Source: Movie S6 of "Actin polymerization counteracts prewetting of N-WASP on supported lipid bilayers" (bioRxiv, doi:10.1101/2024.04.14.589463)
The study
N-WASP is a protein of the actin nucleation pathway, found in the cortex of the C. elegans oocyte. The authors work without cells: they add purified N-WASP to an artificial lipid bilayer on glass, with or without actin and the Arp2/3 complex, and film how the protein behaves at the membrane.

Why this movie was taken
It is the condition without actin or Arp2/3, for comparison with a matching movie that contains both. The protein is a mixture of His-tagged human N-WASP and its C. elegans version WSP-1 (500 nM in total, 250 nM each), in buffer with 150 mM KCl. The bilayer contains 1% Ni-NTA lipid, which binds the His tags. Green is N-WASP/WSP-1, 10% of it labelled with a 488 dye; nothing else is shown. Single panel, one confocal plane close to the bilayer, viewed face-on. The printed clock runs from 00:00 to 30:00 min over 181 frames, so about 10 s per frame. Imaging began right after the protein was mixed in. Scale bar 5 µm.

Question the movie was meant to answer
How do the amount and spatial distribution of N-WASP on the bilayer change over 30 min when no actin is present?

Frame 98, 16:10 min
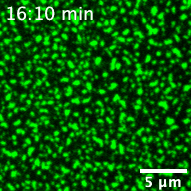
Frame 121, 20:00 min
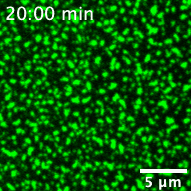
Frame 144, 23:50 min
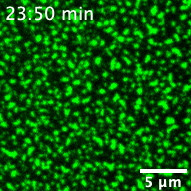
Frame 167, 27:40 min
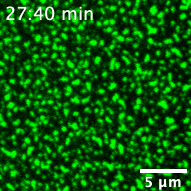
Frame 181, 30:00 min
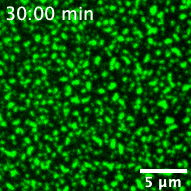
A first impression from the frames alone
Coarsening arrests: small clusters survive beside large ones for more than ten minutes. Seen: from about 16:00 to 30:00 nearly all clusters keep their sites and neighbours apart from a slight common shift, and many small clusters sit close to larger ones without disappearing. Established: fluid condensates with appreciable line tension and molecular exchange tend to ripen or fuse. Inference: exchange, cluster motion or the driving force has become very small. Candidates are hardening N-WASP contacts, many-tag drag, bilayer pinning or low line tension. The arrested outline does not show whether molecules still turn over inside it.

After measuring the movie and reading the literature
N-WASP clusters freeze in place without actin
Without actin, clusters of the protein N-WASP on an artificial membrane form within minutes and then stay almost unchanged for the rest of a half-hour film, small ones next to large ones, a standstill that the authors' own figures already show.

N-WASP and its worm counterpart WSP-1, bound to an artificial bilayer through His tags, gather into clusters within minutes. The first reader noted that from 16 min the pattern stands still, with small clusters surviving beside large ones. This is correct: between 16 and 30 min, 1 of 294 clusters lost more than half its contrast, or 0 of 251 in a second version of the test. The test can see losses: it found 19 of 20 erased by us and 15 of 339 real ones early in the film. The slight common shift is stage drift.

Two details change. The standstill is not a transition at 16 min; it develops smoothly and is mostly complete by 8-10 min. And little coarsening came before it: pattern length rose about 10%. Nor is the stop absolute. Peak number still slips from 286 to 274, and clusters vary more over 13 min than over one or two.

The standstill is not universal among the bilayer films. Human N-WASP at 500 nM (0 of 100 lost) and the mixture with actin (1 of 285) stand still late. Human N-WASP at 250 nM (8 of 174) and WSP-1 at 100 nM (7 of 239) still lose small clusters, and one field was too early to judge.

The cause is untested here. The mixture was not photobleached in the paper, nor were surface condensates bleached at different ages. For the single proteins the lipid dye recovers almost fully, while human N-WASP condensates regain little in five minutes. That argues against an immobile bilayer and for slow protein rearrangement. Hardening is a weaker inference: the authors write that mixing the two proteins delays it. Drag from many lipid anchors, or ripening too slow to see in 14 min, remain possible; our near/far comparison is too weak to exclude the latter.

The paper already shows the standstill: straight kymograph tracks to 30 min for this condition, a contrast curve that levels off, spots that look fixed in a two-colour version, and, for human N-WASP, a marked end of coarsening. The text found does not discuss arrest of the mixture. The nearest paper opened, the published version, does not either in the passages read. Nephrin-Nck-N-WASP clusters, by contrast, keep merging for minutes.

What is left as new is a per-cluster count in one film. The movie's brightness was also rescaled, so it cannot show how much protein was bound. Bleaching the mixture at 2, 10 and 25 min would test the cause.

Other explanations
1. Many-tag drag: each cluster is held by many Ni-NTA lipids and cannot move to fuse, while molecules still exchange: about 20%. For: stillness everywhere; Ni sites saturate by the authors' estimate. Against: it does not by itself stop ripening. Untested: no untagged or fewer-tag film.
2. Ordinary ripening, too slow to see in 14 min, from low line tension: about 15%. For: peak number 286 -> 274 and length still creep, and the near/far test is weak. Against: 1 of 294 lost.
3. Immobile bilayer pinning the lipids: about 4%. Against: DiI recovers on 1% Ni-NTA bilayers carrying the single proteins, and bilayers were FRAP-checked in each well. Sparse defects that hold only clusters are not excluded.
4. Display or repeated-frame artefact: under 1%. Against: no repeats, and drift visible.

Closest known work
Nearest: PMC11648614 (PNAS version of this study; passages opened). Same system; says the histogram split is maintained without actin, that human N-WASP hardens less than WSP-1, and that recovery after bleaching depends on, but is not fully explained by, lateral diffusion. In the passages read it does not discuss arrest of the mixture. What is left as new is only the per-cluster count.
PMC4238058 (Banjade and Rosen 2014; passages opened): p-Nephrin/Nck/N-WASP clusters on bilayers, irregular with low line tension, but they fluctuate, exchange and coalesce over minutes. Different proteins and tether.
PMC9361016, PMC9477739, PMC6624021: seen in search results only, not opened.

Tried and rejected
My first version said the mixture arrests earlier than human N-WASP; a check shows the opposite, so this was dropped. It also said the standstill repeats in 4 of 4 bilayer fields; the survival test supports a late standstill in only 2 of 5.
Uncorrected correlation overstated early change (0.45-0.7); much of that was sub-pixel drift.
A first near/far test was void (0-1 near peaks, 12 of 20 injected losses found) and was replaced.
Peak persistence within 2 px (0.93 from minute 16 to 29, chance 0.16) understates survival, because faint peaks cross the threshold.
Total bound protein was not read from the movie, since it is rescaled.

